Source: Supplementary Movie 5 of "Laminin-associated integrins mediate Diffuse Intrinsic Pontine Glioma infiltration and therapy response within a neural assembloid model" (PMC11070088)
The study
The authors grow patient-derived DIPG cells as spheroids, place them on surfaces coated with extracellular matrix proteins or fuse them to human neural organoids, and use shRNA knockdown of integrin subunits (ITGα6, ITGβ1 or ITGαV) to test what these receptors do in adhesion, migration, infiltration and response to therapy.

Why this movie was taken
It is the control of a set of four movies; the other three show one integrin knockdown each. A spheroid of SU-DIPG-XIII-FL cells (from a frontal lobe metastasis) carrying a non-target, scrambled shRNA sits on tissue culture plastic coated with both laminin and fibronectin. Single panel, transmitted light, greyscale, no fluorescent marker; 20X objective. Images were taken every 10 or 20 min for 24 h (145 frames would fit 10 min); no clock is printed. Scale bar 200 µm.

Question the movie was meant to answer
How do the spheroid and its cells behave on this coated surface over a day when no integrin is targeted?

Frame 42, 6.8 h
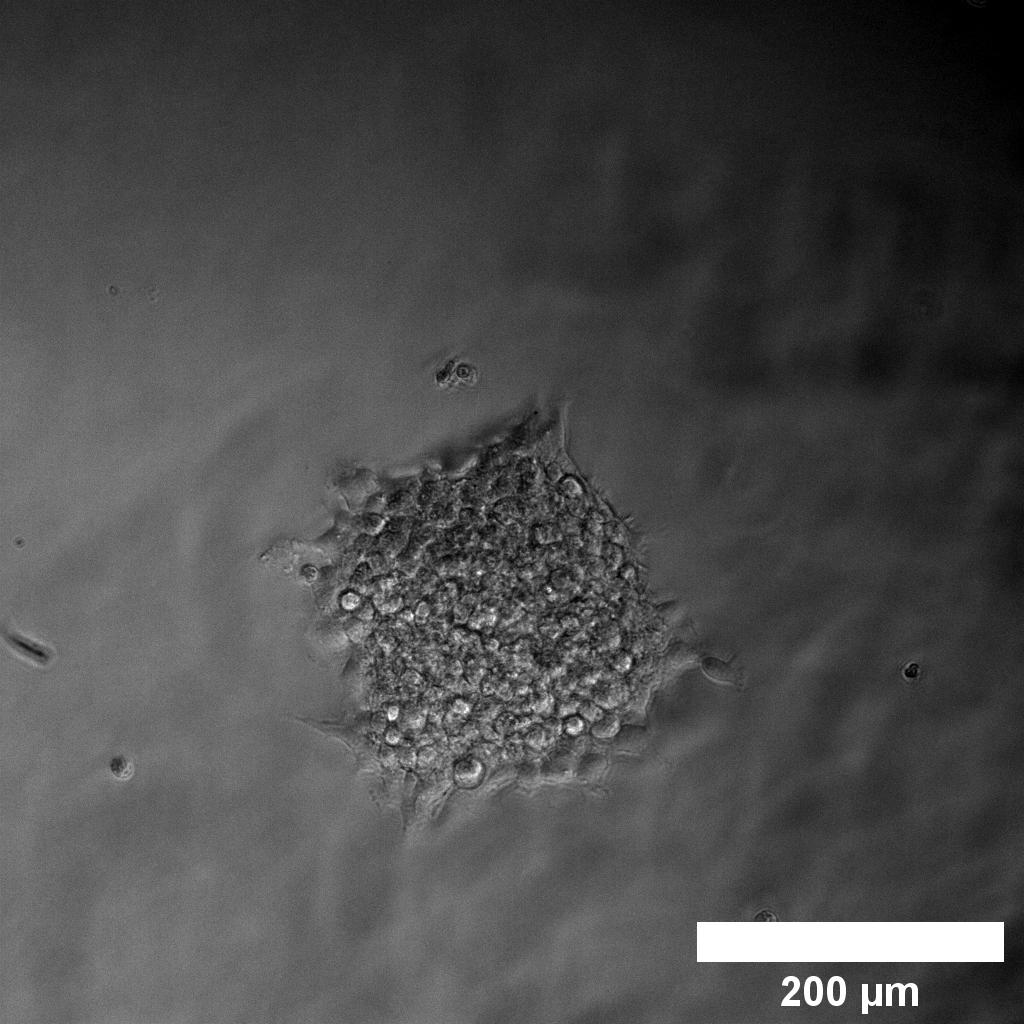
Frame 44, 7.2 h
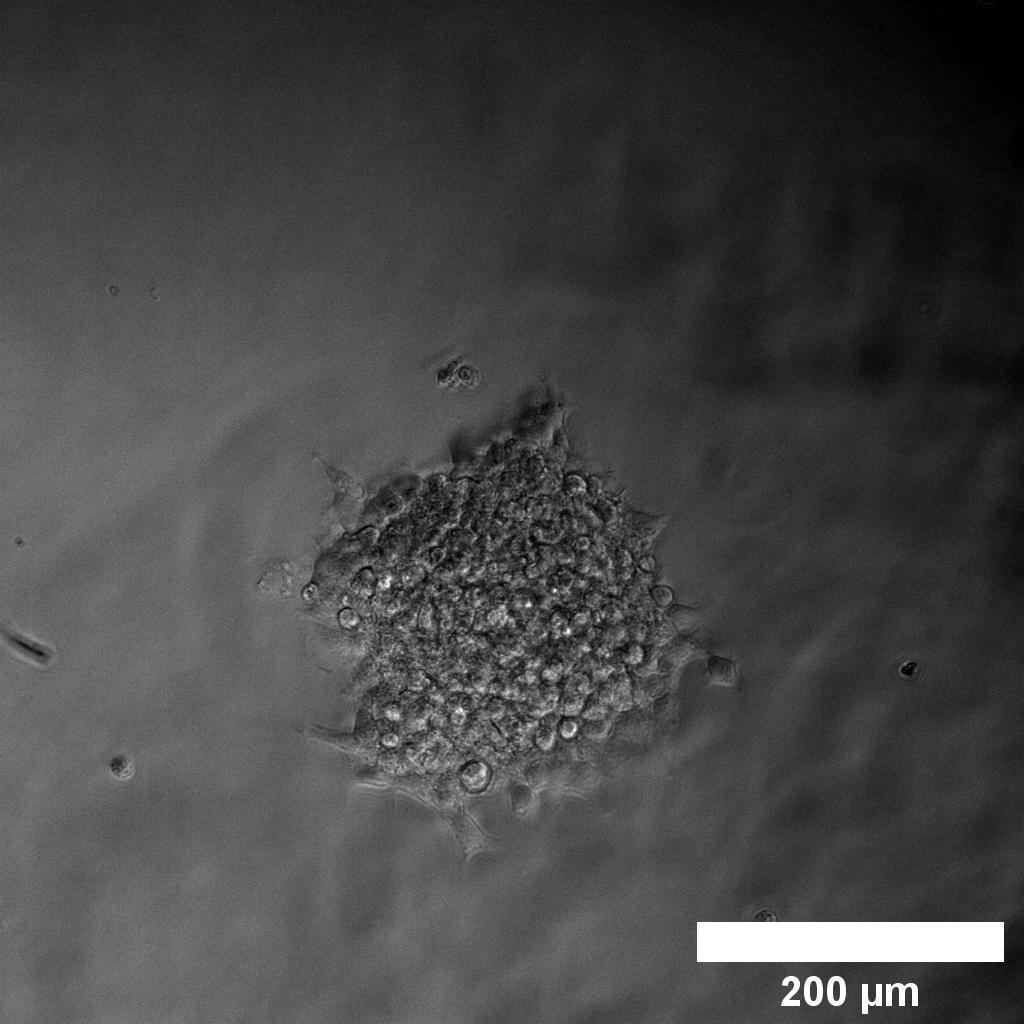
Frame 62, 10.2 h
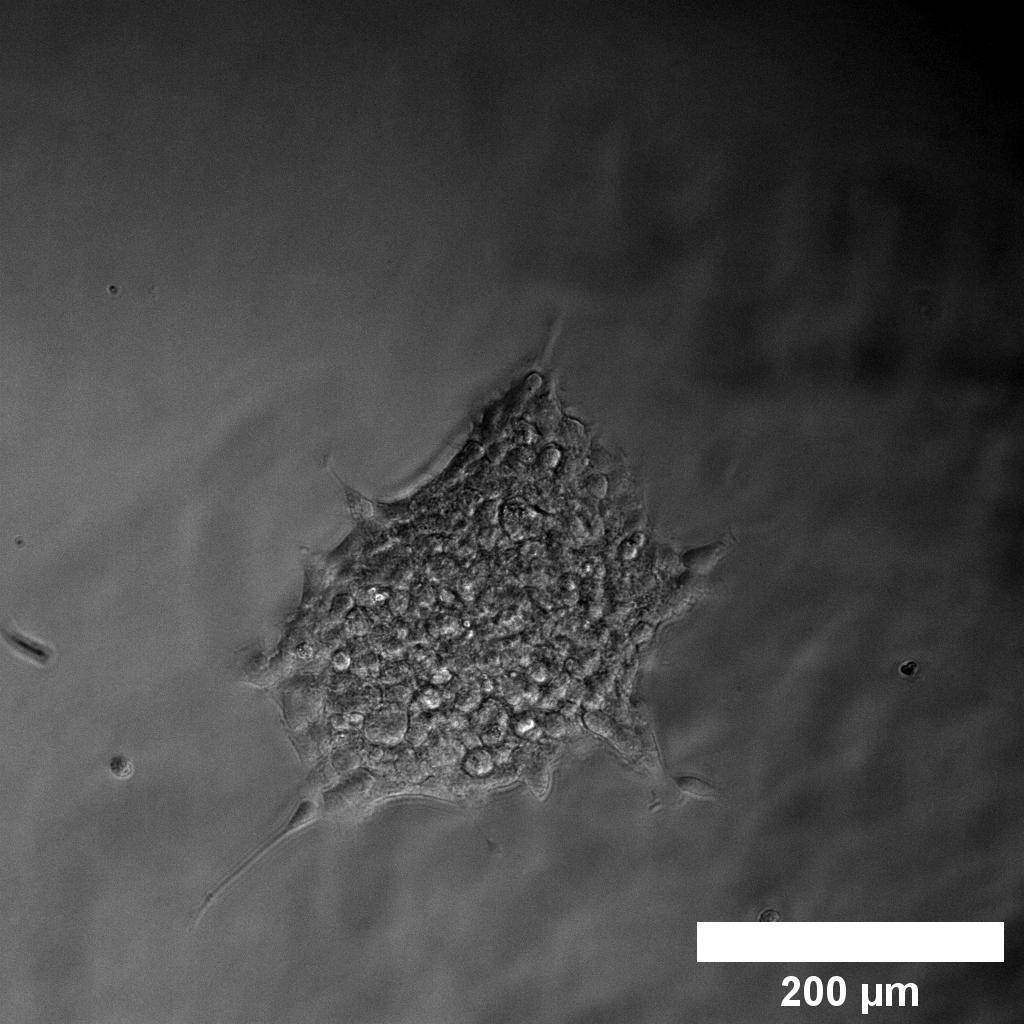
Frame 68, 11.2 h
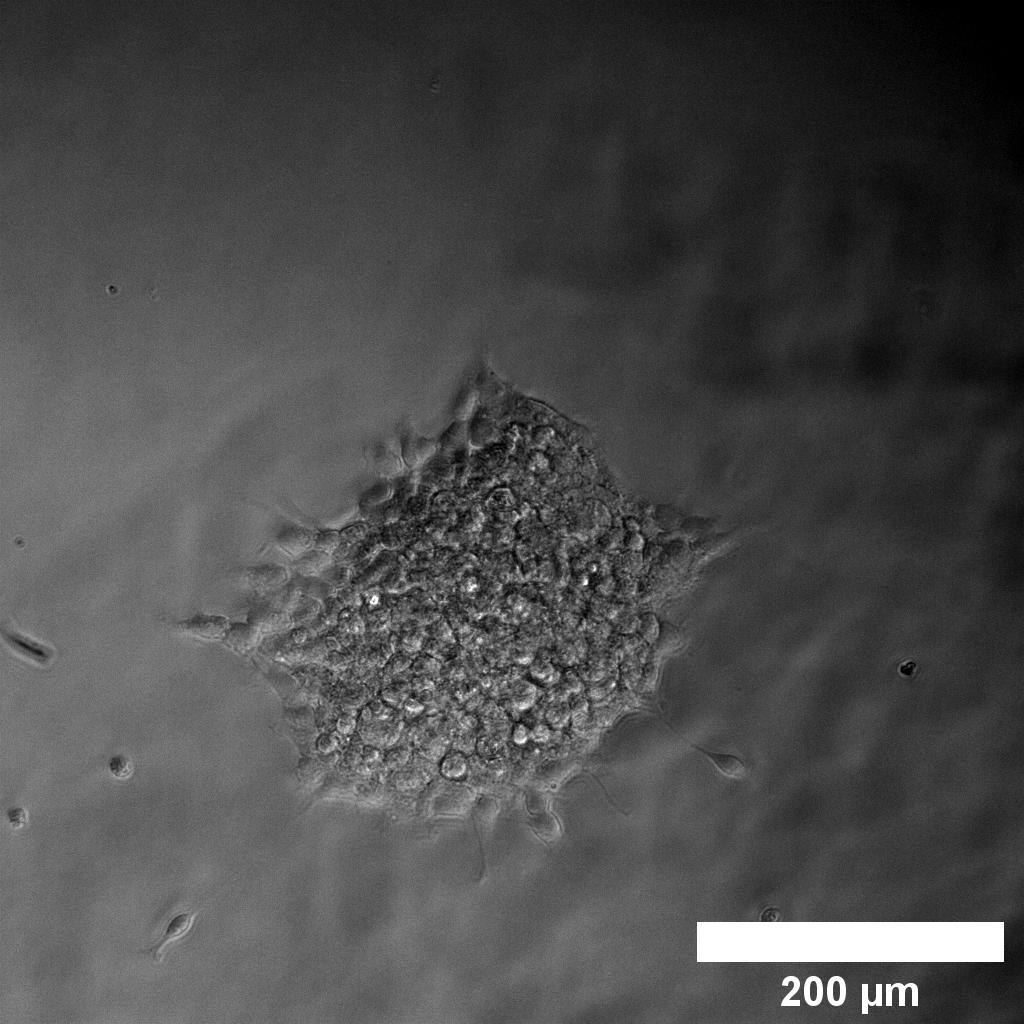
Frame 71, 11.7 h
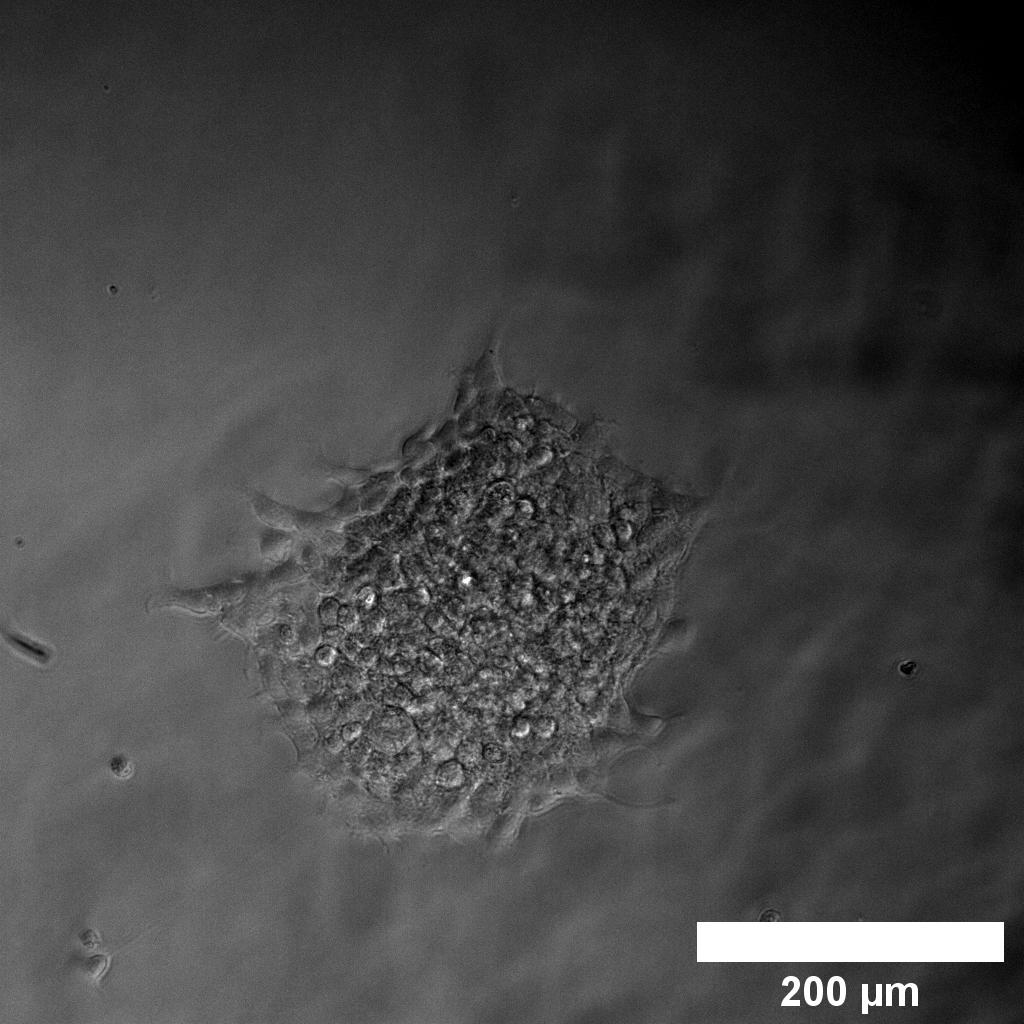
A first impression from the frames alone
Cells that have lost broad contact repeatedly return along a previously visible thin thread. At about 4.8, 5.7, 11.3, 14.3, 15.3-16.7 and 22.5-24.0 h, cell bodies stand away from the group on a thread and then rejoin it, mostly along the thread's line. In the last case a straight thread spans roughly 140 µm before the cell comes back. Established: migrating cells leave retraction fibres, and other gliomas form long contractile tumour microtubes. Inference: the threads could be working tethers that set how far a cell can go, so that net invasion depends on tether failure as well as on integrin grip. A knockdown could then change dispersal by altering the chance of return rather than crawling speed. Not every gap closes by pulling, because the left lobe also advances to meet its leader.

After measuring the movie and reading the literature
Straying tumour cells often return along thin threads
In this one control movie, six of nine brainstem tumour cells seen to step off their clump came back within about two hours with a thin thread visible for at least part of the trip, but the three that did not come back had also drawn threads, so whether the threads bring cells home is untested.

First what cannot be decided: nothing was cut, no force was measured, and there is no set of unthreaded departures to compare. Whether the threads bring cells back is untested.

What is seen is a real behaviour. As this control spheroid spreads on laminin plus fibronectin, single cells step off its edge. Of nine departures I followed, six came back: upper right (frames 29-32), upper left (33-39 and 132-143), lower right (62-71), lower edge (83-88) and left strand (93-101). A thin thread is visible in part of all six, and clear against offset lines in five. The longest line is about 159 um, at frame 136. A tenth cell is still out at the end.

The count against matters as much. Three of the nine did not return in view, one at lower left and two leaders at the right that left the field, and all three had drawn threads. One more cell joined with no thread seen. The lower-right cell has no detectable thread at frames 64-65, and its later thread points elsewhere on the rim. The line test also fails at 34 and 137 and scores positive at 124 where I see nothing.

Some returns look like retraction: compact bodies around fast inward moves, and a rim that rises toward the thread at 138-140. But inward and outward steps overlap (51 against 46 um per frame in the best case), bodies are sometimes compact going out and elongated coming in, and one cell re-spreads on the way. Body shuttling within a long process remains a serious rival: at upper left the process precedes the body, and on fibronectin bodies move out and back in persistent processes. I withdraw two mis-positioned measurements of the right-hand arrival.

The wider claim, that knockdown could alter the chance of return, is not supported: alpha6 and beta1 knockdown spheroids show no departures in the frames viewed, alphaV no clear one, and laminin alone is too crowded.

The source text found does not mention threads or returns and measures area at 24 h; the Figure S8 image could not be opened, only its caption. The nearest opened paper shows fly germ cells separating while a last tether is tugged off or snapped. What remains new is the threaded out-and-back trip of DIPG cells, in one movie: a modest case, useful because endpoint area hides departures that are undone.

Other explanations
1. Body shuttling inside a long bipolar process (about 25%). For: the process precedes the body at upper left, frames 28-34, and bodies move out and back in persistent processes on fibronectin. Against: the outer process disappears and the body rounds in returns 4 and 6.
2. Active crawling back, guided by a slack deposit or attraction to the group (about 20%). For: one arrival with no thread seen; re-spreading at 139; inward and outward speeds overlap. Against: straight lines ending at the moving cell; compact bodies in some fast inward moves.
3. Chance re-encounter or flow (about 4%). For: loose debris drifts through. Against: returns from several directions; static debris stays put.
4. Imaging artefact (about 1%). Against: threads seen by eye across successive frames, and most beat offset lines.

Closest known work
PMC7479147 (opened by keyword) is the nearest opened: live fly germ cells separate from a cluster while contracted rear foci remain the primary tether, which is tugged off into the tail or snapped. Same: a last tether between leaving cell and cluster, and its release. Different: developing germ cells in vivo; the passage read shows separation, not return. What is left as new: threaded out-and-back trips of DIPG cells on coated plastic, in one control movie. Not opened, titles or abstract openings only: PMC10684558 (model of microtube-driven glioma invasion), PMC3184095 (fibronectin matrix assembly, cohesion and reduced glioblastoma dispersal), PMC10718147 (retraction fibres finally break), PMC7020612 (review of DIPG invasion). No threaded return of DIPG cells was found in five searches of open titles and abstracts.

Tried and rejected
Speed as proof of pulling: rejected, inward and outward steps overlap. Body shape as proof: rejected as mixed, compact outward at 136 and elongated inward at 69 and 138. Thread presence as predictor of return: rejected, 3 of 3 non-returns had threads. All returns along one existing thread: rejected for event 3. Knockdown comparison of return rate: not possible, no departures to count. Line test: fails at 34, 64, 65 and 137, marginal at 96, 97, 99 and 135, positive at 124 with no thread seen. Entries for the right-hand arrival at 126-127 in a check, and the line test at 126 in a check, were mis-positioned and are withdrawn; the 'no thread' there rests on the eye.

